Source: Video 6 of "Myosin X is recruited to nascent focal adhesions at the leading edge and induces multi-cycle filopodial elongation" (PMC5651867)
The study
The authors express fluorescent myosin X, an actin-based motor that induces filopodia, in COS7 cells (African green monkey kidney) on collagen-coated glass. They film it by TIRF microscopy, which lights only the zone next to the glass, together with actin or actin-regulating and adhesion proteins, to study how filopodia start and lengthen.

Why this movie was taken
It follows myosin X in a short filopodium (the lower one) and an adjacent longer filopodium. The living cell co-expresses EGFP-myosin X (green) and mCherry-Arp2/3 (red; the tagged subunit is Arp3, part of the actin-nucleating Arp2/3 complex). The colour assignment is inferred from the fluorophores. One merged panel, room temperature (about 25 °C), the two lasers fired alternately. The printed clock runs from 0 to 165 s over 88 frames, about 1.9 s apart. No scale bar is visible in the frames shown.

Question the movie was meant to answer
How do myosin X and Arp2/3 in a short filopodium and its longer neighbour behave over time?

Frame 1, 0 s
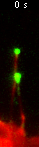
Two filopodia project from the edge of a COS7 cell, each a thin, membrane-covered finger that is normally held up by a bundle of parallel actin filaments with their fast-growing barbed ends at the tip. Myosin X walks toward barbed ends, so it gathers at filopodial tips, and here it forms two intense clusters. The far one caps the longer filopodium. The nearer one most likely marks the tip of the short filopodium, where the two shafts converge or cross. A weak trail of myosin X runs back from this cluster along one shaft, which could be motors travelling to the tip or left behind it.

Arp2/3 nucleates branched actin, the network that drives lamellipodia, and in some models this network is reorganised into filopodial bundles. Tagged Arp3 is concentrated in the cell margin and in a thickened base of one filopodium, and is only faint along the shafts. That faint signal could be freely diffusing complex rather than active branching, and TIRF would also dim any stretch lifted off the glass.

Both filopodia are therefore already formed and loaded with myosin X. The movie will test whether the short one elongates, stalls or retracts, and whether Arp2/3 changes with its myosin X.

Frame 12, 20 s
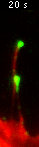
The two filopodia now behave differently: the longer one elongates while the short one stalls and slips slightly back. The long filopodium's tip advances in nearly every frame, a little faster at first, and its shaft bows as it grows. Its compact myosin X cap stays at the tip, as expected if barbed-end actin assembly there outpaces the rearward flow of the bundle. Faint myosin X specks along the distal shaft may be motors in transit.

In the short filopodium, the myosin X cluster retreats slightly and, from about 13 s, draws out into a tail toward the cell along the shaft with the thickened base, which strengthens the assignment of this cluster to the short filopodium. Some motors are probably being carried rearward with the actin as tip assembly slows, though retraction of the whole bundle could look similar.

Arp3 remains concentrated in the margin and base, with no clear build-up at the growing tip, so this extension gives no sign of needing local Arp2/3 enrichment.

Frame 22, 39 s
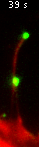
The long filopodium keeps elongating steadily, while the short one gathers its myosin X back into a single cluster without advancing. The long tip moves outward throughout, bending further to one side, and its myosin X cap stays compact. Weak myosin X trails just behind the cap around 24–26 s, and fainter specks lie along the shaft later. Some motors probably fall behind as the tip advances, though these frames cannot separate that from transport.

In the short filopodium, the rearward tail lasts until about 26 s, then shortens, and by 39 s the cluster is compact and slightly closer to the cell. Motors from the tail may have walked back to the tip while the tip slipped rearward, or dispersed. The earlier tail was therefore transient.

Arp3 shows no distinct accumulation at the growing tip, but at the short cluster it is about twice as bright as in the long shaft beyond. Overlap of the two shafts accounts for only part of this; a swollen tip, closer contact with the glass or local recruitment could add the rest, and some spill from the very bright myosin X cannot be excluded. From about 34 s, a small myosin X spot sharpens just beyond the cell margin, possibly a nascent filopodial tip.

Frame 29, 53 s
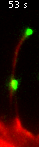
The two filopodia keep diverging: the longer one elongates steadily, while the short one now retracts slowly, its myosin X cluster slipping cellward in small steps by a little over half the distance the long tip gains. Rearward actin flow probably exceeds barbed-end assembly in the short bundle. Its cluster stays intense and stretches only slightly toward the thickened base, so shortening does not require loss of myosin X from the tip.

The long tip keeps its compact cap. A faint myosin X trail appears behind it at about 43–45 s, has largely cleared by 49 s and begins to reappear at 53 s, suggesting that few motors sit on the shaft at once; their direction cannot be read.

Arp3 stays brighter at the retracting short tip than the two overlapping shafts readily explain, but does not build up at the growing long tip. Local Arp3 therefore does not go with elongation here, whether it is recruited or merely fills a wider tip near the glass. Arp3 also brightens in the thickened base and adjoining margin from about 49 s, possibly through new branched actin or closer contact with the glass. The small myosin X spot beyond the margin fades and is not visible at 53 s, having dispersed or left the TIRF zone.

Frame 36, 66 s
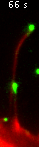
The long filopodium keeps elongating while the short one keeps retracting. The long tip first swings sideways, then advances unevenly, with clear gains around 57–60 s and 64–66 s. As it moves ahead at 66 s, its compact myosin X cap leaves a faint patch just behind, consistent with some motors lagging the tip, although motors approaching it would look similar.

The short filopodium's myosin X cluster slips further cellward and, from about 60 s, again draws a tail toward the base. Renewed rearward actin flow probably drags some motors back, while most stay at the tip. Arp3 at this tip falls by about a third between 57 and 66 s as the myosin X dims with it. Both could be leaving the tip, but two proteins dimming together would also fit the tip lifting slightly off the glass. The gap between the two shafts near their bases has roughly halved since the start, so the bundles are closing on each other.

A myosin X spot returns faintly at the cell margin at 57 s and brightens from 62 s; by 64–66 s it sits at the end of a short Arp3-containing strand, so it may cap a small protrusion. Another cluster moves in from the side, probably the tip of a neighbouring filopodium. Arp3 stays high in the thickened base, but the brightening along the adjoining margin fades, and the long tip shows no distinct enrichment.

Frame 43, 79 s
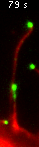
The long filopodium keeps elongating, but at about half its earlier rate, while the short one barely retracts and sheds part of its myosin X. The long tip, still compactly capped, turns: a bend appears close to where the tip stood at 66 s, and the new segment grows out at an angle from it, giving the shaft an S shape. Barbed-end assembly probably continues in a new direction from a point held to the glass, though sideways drag on the tip could also kink it.

In the short filopodium, the tail lengthens cellward and from about 70 s partly resolves into a second patch, while the main cluster stays at the tip and slips back only slightly. Rearward actin flow probably carries this detached group faster than the tip retracts, so the tail is not simply whole-bundle retraction.

Arp3 extends from the thickened base up the proximal shaft, perhaps as branched network or cytoplasm spreads outward. At the short tip it is now little brighter than two overlapping shafts would give, and the long tip shows no enrichment.

The neighbouring cluster now reveals an Arp3-containing shaft behind it, confirming a moving filopodial tip. The margin spot stays bright at the end of its short Arp3-positive strand.

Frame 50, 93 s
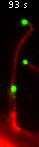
The long filopodium's growth recovers and goes into a hook: the segment beyond the bend lengthens at about the movie's usual rate, roughly twice that of the previous interval, so the tip moves mainly sideways and gains little distance from the cell. The bend itself stays in place, which fits barbed-end assembly continuing in a new direction better than buckling of the existing bundle. Myosin X appears just behind the compact cap at 83–87 s, and a faint patch lies progressively farther back through 91 s, which may reflect rearward flow, though separate specks could give the same impression.

The short filopodium creeps slightly cellward as its detached myosin X fades to a faint remnant, leaving a rounded, intense tip cluster. The motors probably disperse or reach the tip in small numbers.

Arp3 becomes more concentrated in the base, which broadens and ends abruptly below the two fainter shafts, suggesting cytoplasm or branched network filling a shared root.

The neighbouring filopodium's tip approaches with a straight shaft. The margin protrusion's myosin X spot weakens at 89 s and is gone by 91 s, having dispersed or left the TIRF zone.

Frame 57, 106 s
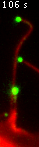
The long filopodium keeps elongating in its new direction: the bend stays nearly in place while the segment beyond it lengthens and the tip advances steadily along it. Barbed-end assembly probably continues at the myosin X cap, which stays compact. Faint myosin X patches come and go between cap and bend, with no readable direction.

The short filopodium still slips slightly cellward, yet its myosin X cluster looks larger and brighter from 96 s and regrows a tail toward the base. Arp3 at this tip brightens with it, by about 40%. Motors may be accumulating there while rearward flow drags some back, with Arp3 recruited or filling a wider tip; because both signals rise together, closer contact with the glass could also explain much of the change. Retraction does not visibly deplete this tip of motor.

Arp3 spreads sideways at the base into a broader wedge, without distinct enrichment at the long tip.

The neighbouring filopodium advances almost to the long shaft, then slows beside it. From 96 s a myosin X spot persists just outside the margin beside the base, at the end of a faint Arp3 strand, possibly the earlier protrusion returning.

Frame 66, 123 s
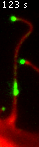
After more than a minute of mostly rearward slipping, myosin X now leaves the short filopodium's cluster in the tipward direction. The two shafts below the cluster close their remaining gap and look like one by about 114 s, so the bundles have probably zippered together. At 121 s, some 7 s later, a small outgrowth appears on the cluster's distal side, and by 123 s this is a bright streak along the long shaft, with weaker specks reaching toward the hook. The streak lengthens several times faster than the long tip had been growing, which favours motors walking toward barbed ends over new actin growth; the merged bundle would give them a track toward the longer tip. Renewed growth of the short filopodium alongside it remains possible.

Arp3 at the short tip drops by about a third at 119 s, shortly after its myosin X starts to dim and just before the streak appears, and shows no distinct enrichment in the streak. Local Arp3 may disperse as the tip is absorbed, or the tip may shift away from the glass.

The long filopodium advances until about 117 s, then stalls and swings slightly back. The neighbouring tip withdraws slightly. Arp3's sideways arm at the base fades, leaving a narrower root. The margin protrusion's myosin X spot moves outward, suggesting elongation.

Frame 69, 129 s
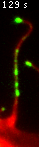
The short filopodium is now exporting much of its myosin X along the long shaft. The bright streak lengthens tipward through 127 s, and by 129 s it has broken into separate patches, with the farthest bright one well beyond the shrinking parent cluster. The leading bulk moves outward while the parent cluster stays almost still, supporting motors walking toward barbed ends in groups along a shared or closely apposed bundle rather than extension of the short tip itself.

The bulk of this supply has not yet reached the long tip, although faint specks already dot the shaft ahead of it up to the hook, so a few motors may be arriving. The long tip is now retracting at nearly twice the speed at which it had grown: the hooked segment shortens toward a nearly stationary bend, and its cap stretches at 129 s. Barbed-end assembly there probably no longer outpaces rearward flow, or tip adhesion has slipped. The retraction begins before the main motor load arrives, so that load cannot be its cause.

The neighbouring tip jumps back by 125 s, then pauses. Arp3 overlaps its cap afterwards, so the apparent separation at 123 s probably reflects tip movement between the alternating exposures. Arp3 also brightens in the shared root, perhaps through new branched network, without marking the moving patches.

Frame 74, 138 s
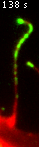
The short filopodium has now given up nearly all its myosin X, and the motors are moving in bulk along the long shaft toward its tip, roughly ten times faster than the long tip ever grew. The parent cluster collapses to a faint remnant by 131 s, while the bright stretch moves outward in every frame, passes the lower curve by 134 s and fills the bend by 138 s. The proximal shaft clears behind it, leaving weak, slower or stranded patches. Because the motors follow a nearly fixed curve while the long tip gains no ground, the shift is best explained by many motors walking toward barbed ends along a continuous or merged bundle. Elongation of the short filopodium would not by itself empty the track behind it.

A weaker stretch of myosin X already spans the hook to the cap by 136 s, so the first motors have probably arrived, but the dense group has not yet joined. The hook still shortens, more slowly than before, so the approaching motors have not restarted elongation. Arp3 remains in the shared root and does not travel with the wave, arguing against co-transport of Arp2/3. The margin protrusion's myosin X stays weak, while the neighbouring tip barely moves.

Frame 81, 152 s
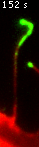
The dense myosin X group from the short filopodium has now reached the long filopodium's tip, so the two motor populations have merged. It crosses the remaining gap in the hook at 140 s and joins the cap by 142 s. Later groups keep moving outward and the rear edge of the bright stretch follows, leaving only faint specks on the proximal shaft. Because the front can go no farther while the rear catches up, motors pack into the hook, which becomes continuously bright. Its greater apparent thickness comes from that brightness, since the Arp3-marked shaft beneath keeps its width. The motors probably queue where the bundle's barbed ends finish.

The enlarged supply does not restart growth: the tip slips slightly back toward the bend through 152 s, though at only about a quarter of its retraction speed before 129 s. Motor abundance alone is therefore not enough over these ten seconds; actin assembly or tip adhesion may be limiting. In U2OS cells, more myosin X goes with slower extension and slower retraction (PMC11527427), but here the slowing began before the dense group arrived.

Arp3 stays in the root, while the adjoining margin advances slightly, possibly through branched actin growth. The margin protrusion's myosin X spot fades almost completely, and the neighbouring tip stays nearly still as its cluster rounds up.

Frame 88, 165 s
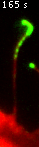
The long filopodium now holds most of the visible myosin X as a dense, continuous load over its hook, and bringing the motors there has still not restarted growth. The rear edge of this load moves tipward until about 161 s and then holds, so the hook becomes brighter and smoother and the load ends abruptly. Motors probably keep walking into a queue behind occupied barbed ends; in U2OS cells some filopodial tips hold more myosin X than the actin there could bind (PMC11527427).

Behind it, weaker myosin X patches persist along the lower curve, brightening and regrouping without clear progress. They may be stragglers, or motors shed from the queue and carried rearward.

The tip slips slightly back while the bend stays put, so rearward flow probably still matches or exceeds assembly; the final frames cannot show whether elongation resumes later.

Arp3 becomes less concentrated in the root and spreads into the adjoining margin, without enrichment along the shaft. Even under this heavy motor load the hook's Arp3 signal changes little, so myosin X relocated between filopodia without detectable accompanying Arp2/3. The neighbouring tip retracts slightly but keeps its cluster.

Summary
Filopodia are actin-bundle fingers whose length depends on barbed-end assembly at the tip outpacing rearward actin flow. Myosin X walks toward barbed ends and so collects at tips. From 0 to about 117 s, the long filopodium elongated behind a compact myosin X cap, turning at about 66 s so that later growth formed a hook beyond a fixed bend. The short one mostly slipped cellward yet kept an intense cluster, shedding only transient rearward tails (13–26 s, 60–90 s and again from about 96 s). The gap between the two shafts narrowed from the start and closed by about 114 s. From 121 s the short filopodium's myosin X streamed outward along the long shaft, roughly ten times faster than that filopodium had grown; its parent cluster was a remnant by 131 s, the first weak signal spanned the hook by 136 s, the dense group joined the long tip at about 142 s, and the rest packed into the hook by 161 s. Bundle merging probably opened this track. The long tip stopped advancing at about 117 s, retracted fastest at 123–129 s, before the main load arrived, and by 165 s had lost over a quarter of its growth. Arp3 stayed mainly in the margin and shared root and did not travel with the motors, but at the short tip it rose and fell with the myosin X.

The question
Largely answered. For myosin X the answer is clear: it stays clustered in the retracting short filopodium (0–119 s), then leaves tipward and joins the longer neighbour's tip (121–142 s; compare 129 and 165 s). The emptying track behind the moving group favours motor relocation over elongation of the short filopodium. That the two bundles merged is inferred from the single shaft; TIRF cannot resolve the filaments. For Arp2/3, Arp3 fluctuates in the root and margin and shows no distinct enrichment at the long tip or in the moving myosin X. At the short tip it exceeds what two overlapping shafts readily explain while the cluster is bright (most clearly 41–57 s), falls by 66 s, recovers from 96 s and drops again at 119 s. Recruitment, a wider tip or changing distance from the glass could each cause this; spillover of myosin X signal is unlikely to be the main cause, since the heavily loaded hook shows little Arp3 change. Arp2/3 puncta do occur in filopodia of other cells (PMC2639383), and Arp3 location does not report nucleating activity.

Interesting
1. The long filopodium gained a large myosin X load without elongating during the roughly 23 s after arrival, and its retraction slowed. Actin assembly or adhesion may be limiting, or crowded motors may damp both growth and retraction, as rates in U2OS filopodia suggest (PMC11527427). The observation is firm, the cause uncertain, because slowing began before the dense group arrived; image tip VASP, formin and integrin, and measure actin flow by speckle microscopy.

2. The short filopodium released its motors abruptly, about 7 s after the shafts became indistinguishable and just after its Arp3 signal dropped. Its barbed ends may have held the motors until a neighbouring bundle offered a continuing track. Moderately confident, from one event; test with super-resolution or correlative electron microscopy, photoactivated myosin X, and fascin depletion to disturb bundling.

3. Myosin X filled the hook back from the tip, and this dense zone ended abruptly, with weaker patches behind it. This could be a motor traffic jam, or a region of preferred binding on curved or newly assembled actin. Moderately confident of queuing; test with single-molecule tracking, FRAP within the hook, and comparison with straight filopodia.

